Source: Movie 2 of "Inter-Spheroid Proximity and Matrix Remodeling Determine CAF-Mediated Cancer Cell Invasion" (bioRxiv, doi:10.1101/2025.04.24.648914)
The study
The authors embed spheroids of human breast cancer cells (MCF7, Luminal A) and of immortalised human breast cancer-associated fibroblasts (19TT CAFs) in a 3D collagen-I gel and film them, to study how the two cell types and the matrix affect one another.

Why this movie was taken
It is the untreated co-culture in which one CAF spheroid and one MCF7 spheroid start at least 200 µm apart; other movies show MCF7 alone or a closer pair. Single panel, live confocal imaging in 3 mg/ml collagen. Red: mCherry-labelled MCF7 cells. White: H2B-GFP in the CAFs, which marks their nuclei, so CAF cell bodies are not outlined. Green: collagen fibres seen by reflection, without a dye. The printed clock runs from 0 h (about 1 h 10 min after seeding) to 48 h; 49 frames suggest about 1 h per frame, although the methods state 2 h intervals. The length of the white scale bar is not stated for this movie.

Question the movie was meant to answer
What do the two spheroids and the collagen around and between them do over 48 h when the spheroids start this far apart?

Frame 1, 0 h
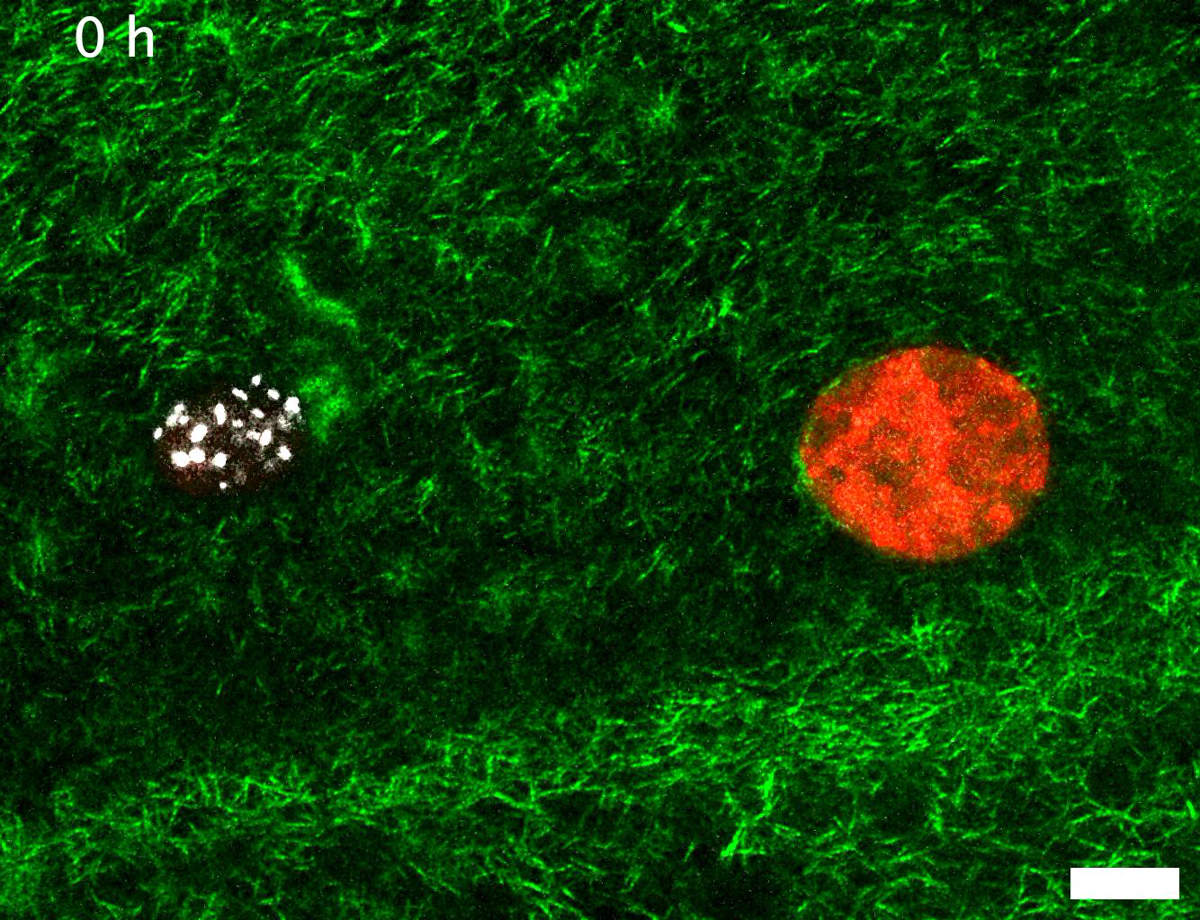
Two cell populations that sit side by side in a breast tumour have been placed in one collagen-I network, far enough apart that they must influence each other through the matrix, through secreted factors, or by migrating across. MCF7 cells are epithelial and, in other work, are held together by E-cadherin junctions and invade collagen poorly alone. CAFs are contractile: they typically grip fibres through integrins, pull with actomyosin, and cut or remodel collagen with proteases. The experiment asks whether CAFs leave their spheroid, whether they reorganise the intervening collagen, and whether the MCF7 cells respond.

At 0 h neither population has visibly invaded. The MCF7 cells form a cohesive, nearly round mass with a smooth border and no protruding strands; their patchy mCherry probably reflects uneven expression between cells. The CAF nuclei are still clustered in a spheroid roughly half as wide, though H2B-GFP would not reveal thin protrusions already reaching into the gel. About two MCF7-spheroid diameters of collagen separate them, filled with short fibres and no continuous tract linking the pair. Local alignment and the denser band beneath both spheroids probably date from gel casting, so they are the baseline for judging later remodelling, as is the bright strand near the CAFs, whose origin is unclear.

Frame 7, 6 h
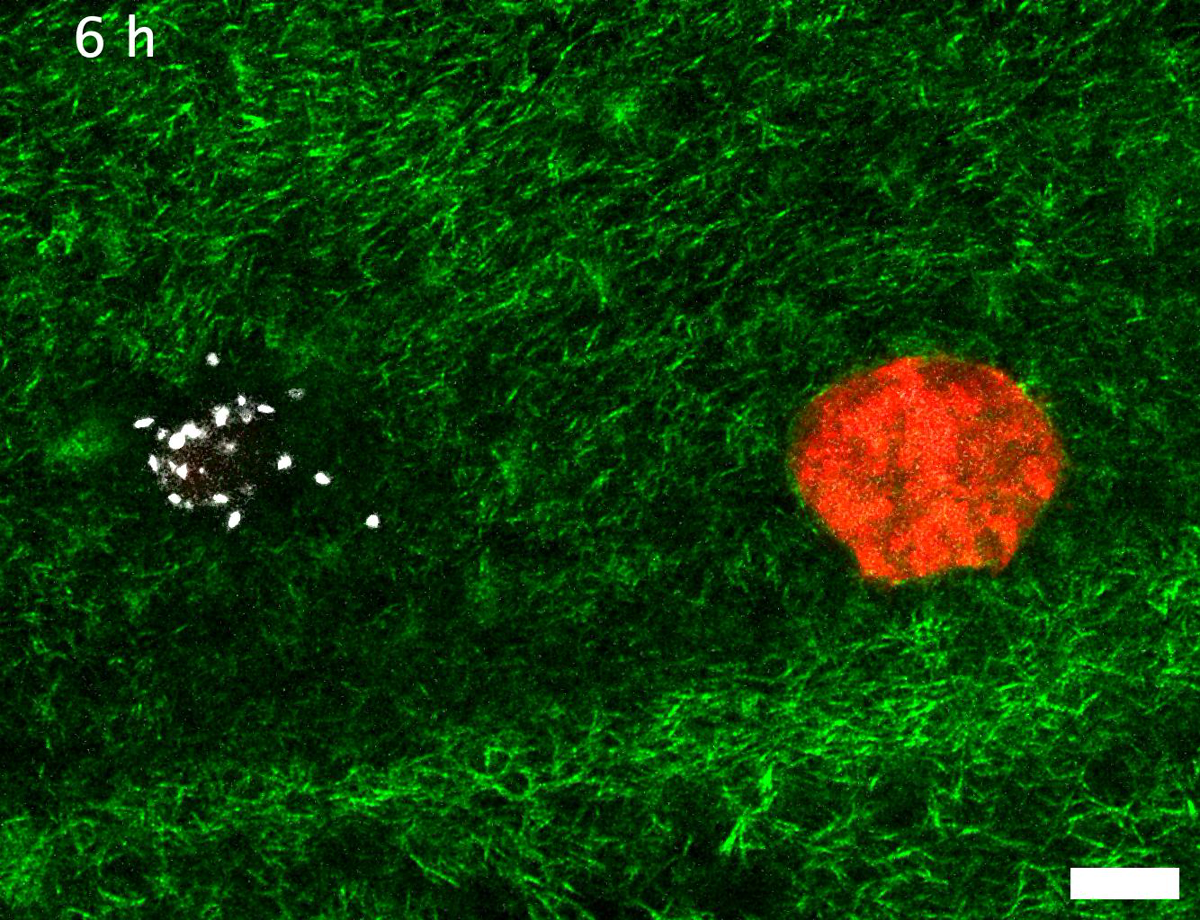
The CAFs have begun to invade the collagen as separate cells, and they are already pulling the gel in. Over these 6 h fibres on every side of their spheroid move toward it, by about a tenth of its width on average; convergence from all sides fits traction rather than stage drift. One nucleus sits at the spheroid's edge by 1 h, breaks away around 3–4 h, and by 6 h lies about three-quarters of a CAF-spheroid width out. Two more trail it on the side facing the MCF7 cells, while others exit in other directions, so attraction is possible but unproven. The gaps between nuclei suggest individual migration, although unlabelled processes could still connect the cells. Pulling and escape both normally need integrin grip and actomyosin.

The MCF7 spheroid stays cohesive but widens by about a tenth, and from 5 h its underside pushes out with two blunt corners. Spreading, proliferation or uneven resistance from the gel could explain this. No CAF nucleus is near, so CAF contact seems unnecessary, though secreted signals and tension carried through the gel remain possible.

The bright strand by the CAFs breaks into a diffuse patch by 1 h and fades by 6 h, through CAF remodelling or a shift out of focus. No aligned collagen tract yet links the spheroids.

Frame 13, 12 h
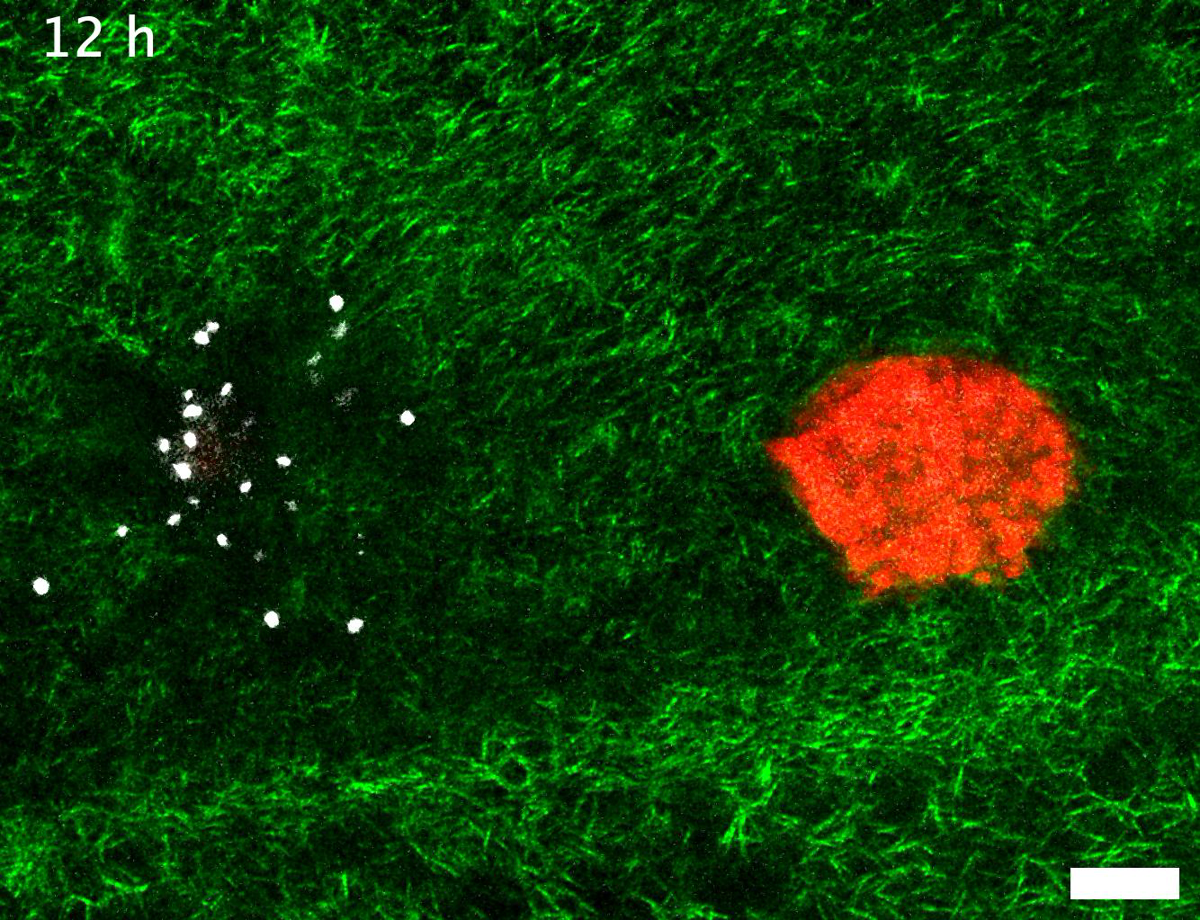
The CAF spheroid is now dispersing in all directions while its cells go on drawing the matrix inward. By 12 h its core has thinned to a handful of nuclei, with separate nuclei scattered around it, although some cells may have left the optical plane. The leading nucleus on the MCF7 side turns mostly sideways and gains little ground, while another appears to move quickly away from the MCF7 cells between about 8 and 10 h, then slows. This stop-and-go, radial escape weakens the case for attraction; crowding, contact repulsion or random migration would suffice.

The MCF7 spheroid, still cohesive, develops a pointed bulge facing the CAFs from about 9 h, and its underside becomes ragged. The nearest visible CAF nucleus remains more than an MCF7-spheroid diameter from the tip, so direct contact is unlikely. Secreted factors or matrix tension could contribute, but so could intrinsic MCF7 motility or a weak spot in the gel.

From 6 to 12 h fibres continue to move toward the CAFs from every side, so displacement by pulling is shown. Collagen close to the core remains poorly reflective, which degradation or steep fibre orientation could add to, and no aligned tract links the spheroids.

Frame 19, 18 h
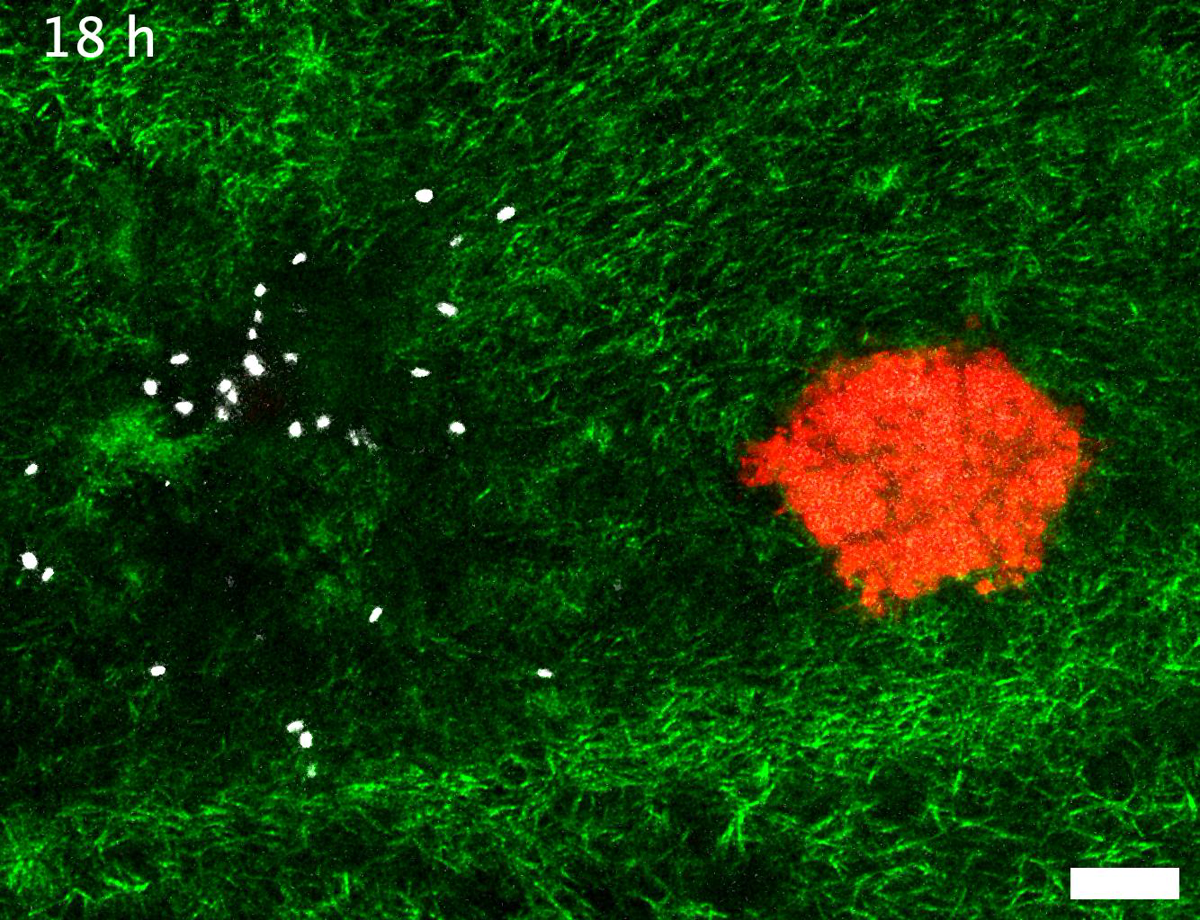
The CAFs continue to disperse as individual cells, but at very different speeds. The lead cell on the MCF7 side gains about a quarter of an initial MCF7-spheroid diameter by 15 h, then slips back by 17 h. Another travels obliquely outward until about 16 h and then stalls, while a third moves steadily, passing below the direct line to the MCF7 cells. The oblique path roughly follows local fibre alignment, so contact guidance is plausible; directed attraction remains unproven. Many nuclei now look elongated, consistent with cells stretched along fibres or squeezed through pores.

From about 16 h, a brightly reflecting collagen patch grows beside the CAF core, on the side away from the MCF7 cells, as the core shifts away from it. CAF pulling may be compacting or reorienting fibres there, although a focus change is possible. Just below the core, a poorly reflective hole begins to open by 18 h.

The MCF7 spheroid stays cohesive while its pointed bulge becomes a knobbly outgrowth and its border roughens elsewhere. A small mCherry-positive spot outside the upper margin from 16 h could be a cell, fragment or out-of-plane protrusion. The nearest visible CAF nucleus is still about one initial MCF7-spheroid diameter away, and no aligned tract links the populations.

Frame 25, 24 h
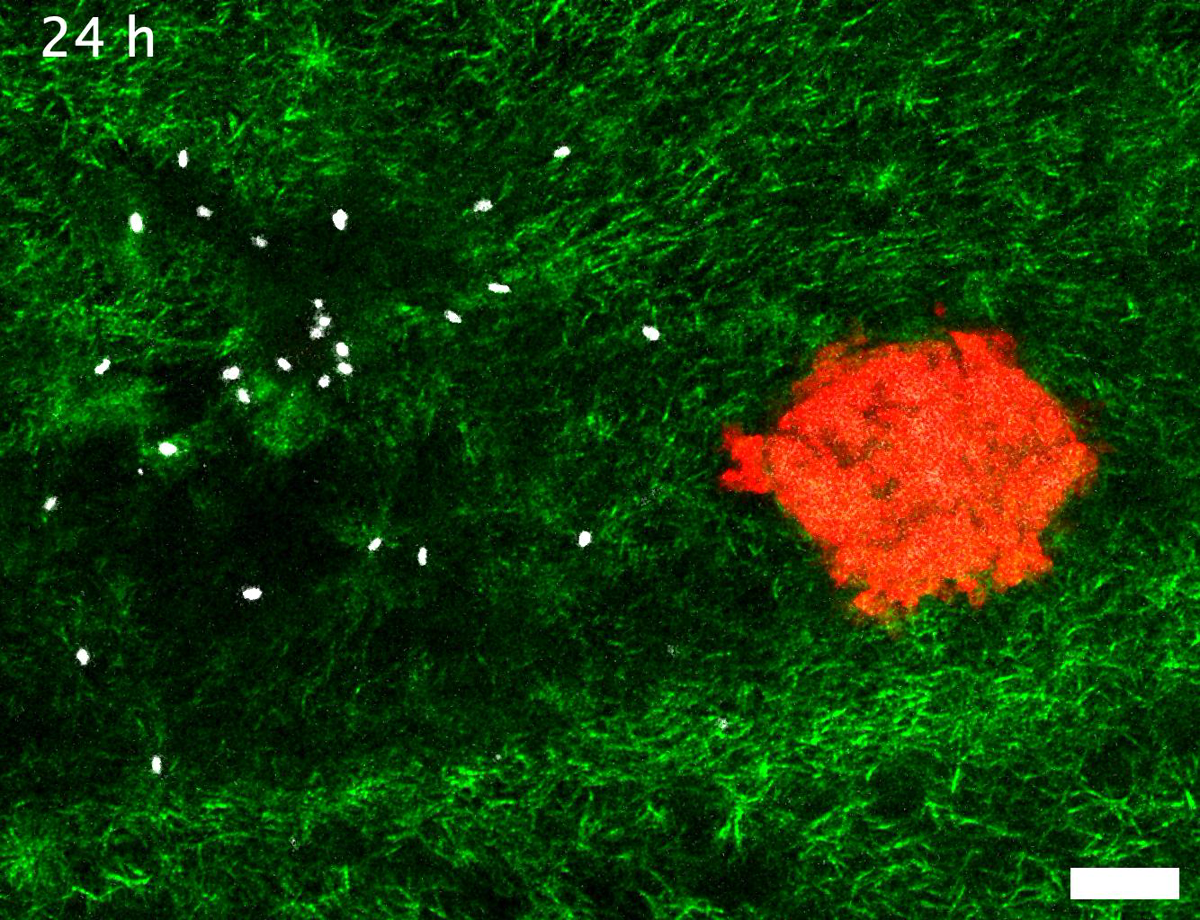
The CAFs' pull on the collagen now opens the gel on one side while gathering it on others. The poorly reflective hole below their core widens to about a third of the initial MCF7 cross-section by 24 h, and at 20–22 h fibres bunch along its tumour-facing edge. The reflective patch beside the core is brightest around 19 h, then breaks up. At 22–23 h, fibres on the side away from the MCF7 cells form coarse strands pointing toward the core, and by 24 h these partly fade. Cells gripping, pulling and releasing fibres would explain the short-lived strands; the hole that stays open suggests that some fibres are torn, displaced or digested, though focus may contribute. At 24 h fibres also radiate around one isolated nucleus, suggesting that a single CAF can tug its surroundings.

CAFs are closing the gap unevenly. One advances quickly until about 21 h, then turns sideways. A nucleus that probably jumped forward after 23 h is now about half an initial MCF7-spheroid diameter away, and another follows the denser collagen band below, in keeping with contact guidance.

The MCF7 outgrowth lengthens slightly into a blunt, attached lobe, while the underside grows more lobed. No nucleus touches the spheroid, although unlabelled CAF processes could reach further.

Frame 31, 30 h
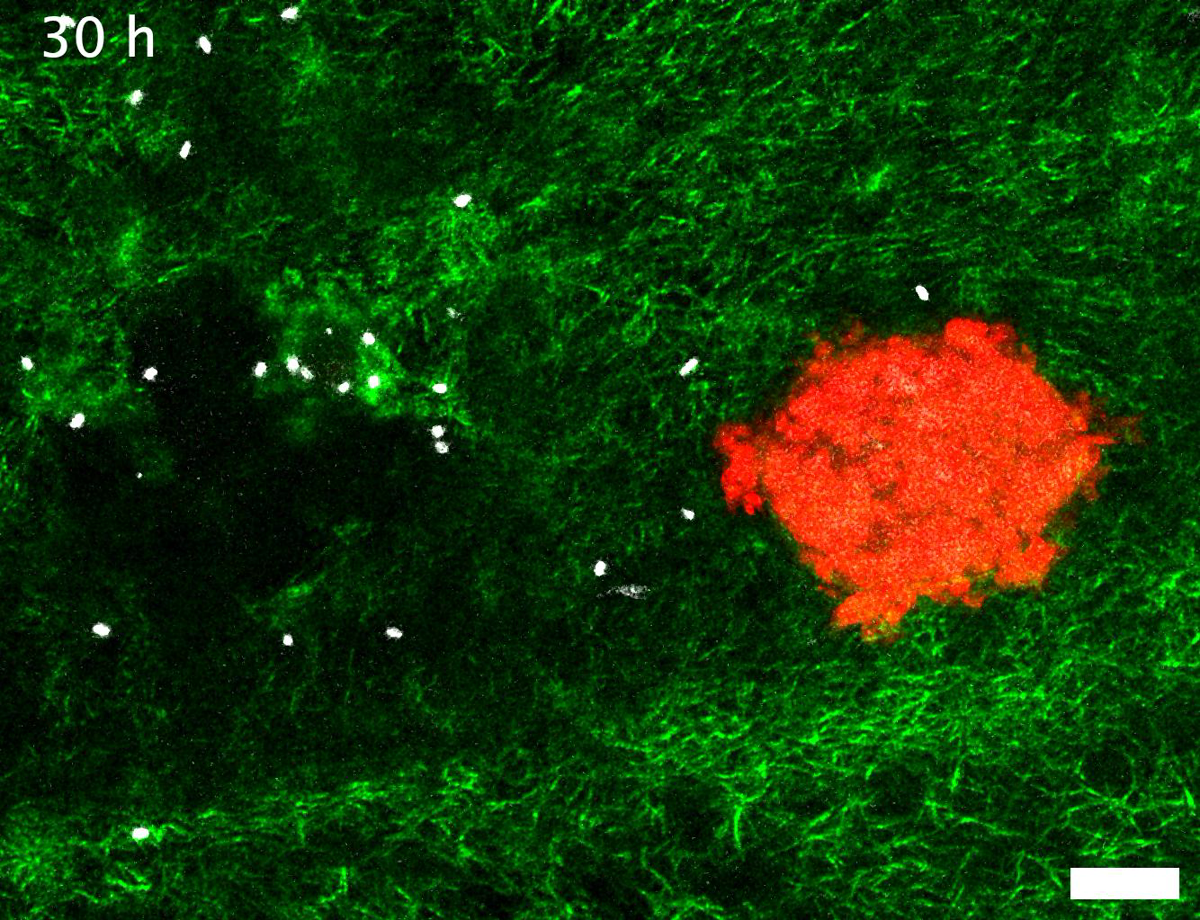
The CAFs have now crossed most of the gap, and unlabelled CAF processes could already touch the MCF7 cells, although no nucleus reaches the border. Assuming its identity holds between frames, the lead nucleus comes close to the outgrowth at 25 h, then moves obliquely past the tumour-facing side and by 29–30 h lies just above the upper margin, so far travelling around the spheroid. A second CAF barely moves until 27 h, advances quickly until 29 h, then stalls near the outgrowth. Below, one CAF stays almost stationary throughout, while another appears near it at 29 h and approaches by 30 h. Others leave along the aligned fibres above, so selective attraction remains unproven.

Around the CAF core the gel gives way abruptly. Between 28 and 30 h the poorly reflective zone roughly triples, to more than the initial MCF7 cross-section, while reflective collagen builds up around the core. Fibres tearing loose and being pulled inward would explain both at this speed better than slow digestion alone; proteolysis may have weakened them first, and local refocusing could contribute, although the collagen band below keeps its brightness.

The MCF7 outgrowth becomes blunter without lengthening, while small projections extend below and on the far side. Tumour spreading therefore does not simply track CAF proximity.

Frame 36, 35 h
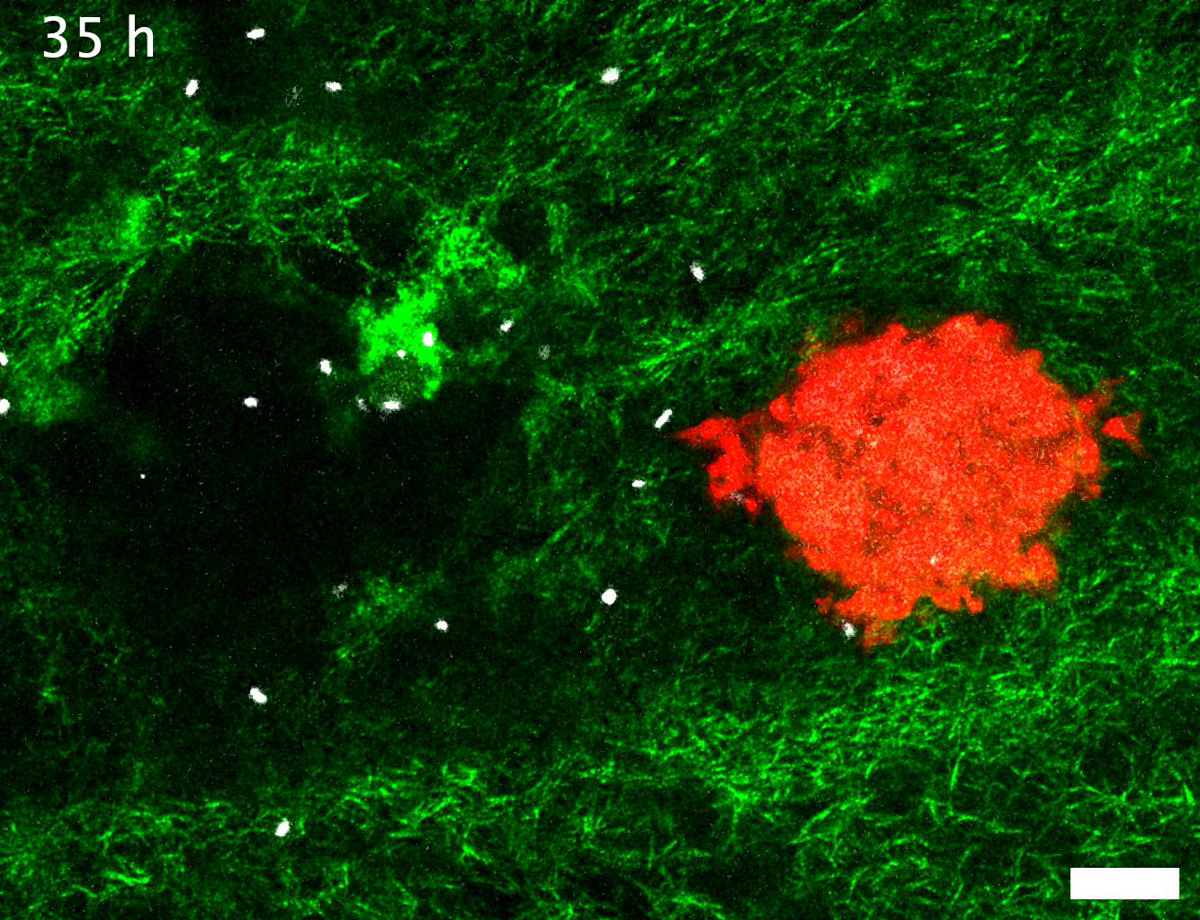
The CAFs and MCF7 cells now meet at the tumour border. The lead CAF nucleus touches the upper margin at 31 h, then is lost from view. A stretched, dim nucleus migrates steadily to the underside, reaching it by 34 h and remaining there at 35 h. At 34–35 h a compact H2B-GFP signal also lies inside the MCF7 outline near the underside, and by 35 h another dim one overlaps the outgrowth's base, so CAFs are probably in, over or under the spheroid's edge.

The blunt MCF7 outgrowth sharpens from 33 h into a spike. The CAF nucleus that had stalled nearby wavers back and forth, then by 35 h sits about a nucleus length from its tip. Meanwhile, at 34–35 h, aligned fibres run from a collagen knot at the edge of the CAF-cleared zone toward the tumour's upper shoulder, passing above the spike, so tension could now be carried between the two populations. In other work, MCF-7 cells and fibroblasts can form cadherin-based adhesions (PMC3296689); direct pulling or guidance along fibres is possible here, but neither is shown. On the far side, an MCF7 cell or small cluster nearly detaches with no CAF nucleus beside it, so secreted factors or intrinsic motility may also contribute.

Around the CAF core, collagen condenses further while the poorly reflective zone grows to over twice the initial MCF7 cross-section. This suggests continued pulling, probably with some proteolysis.

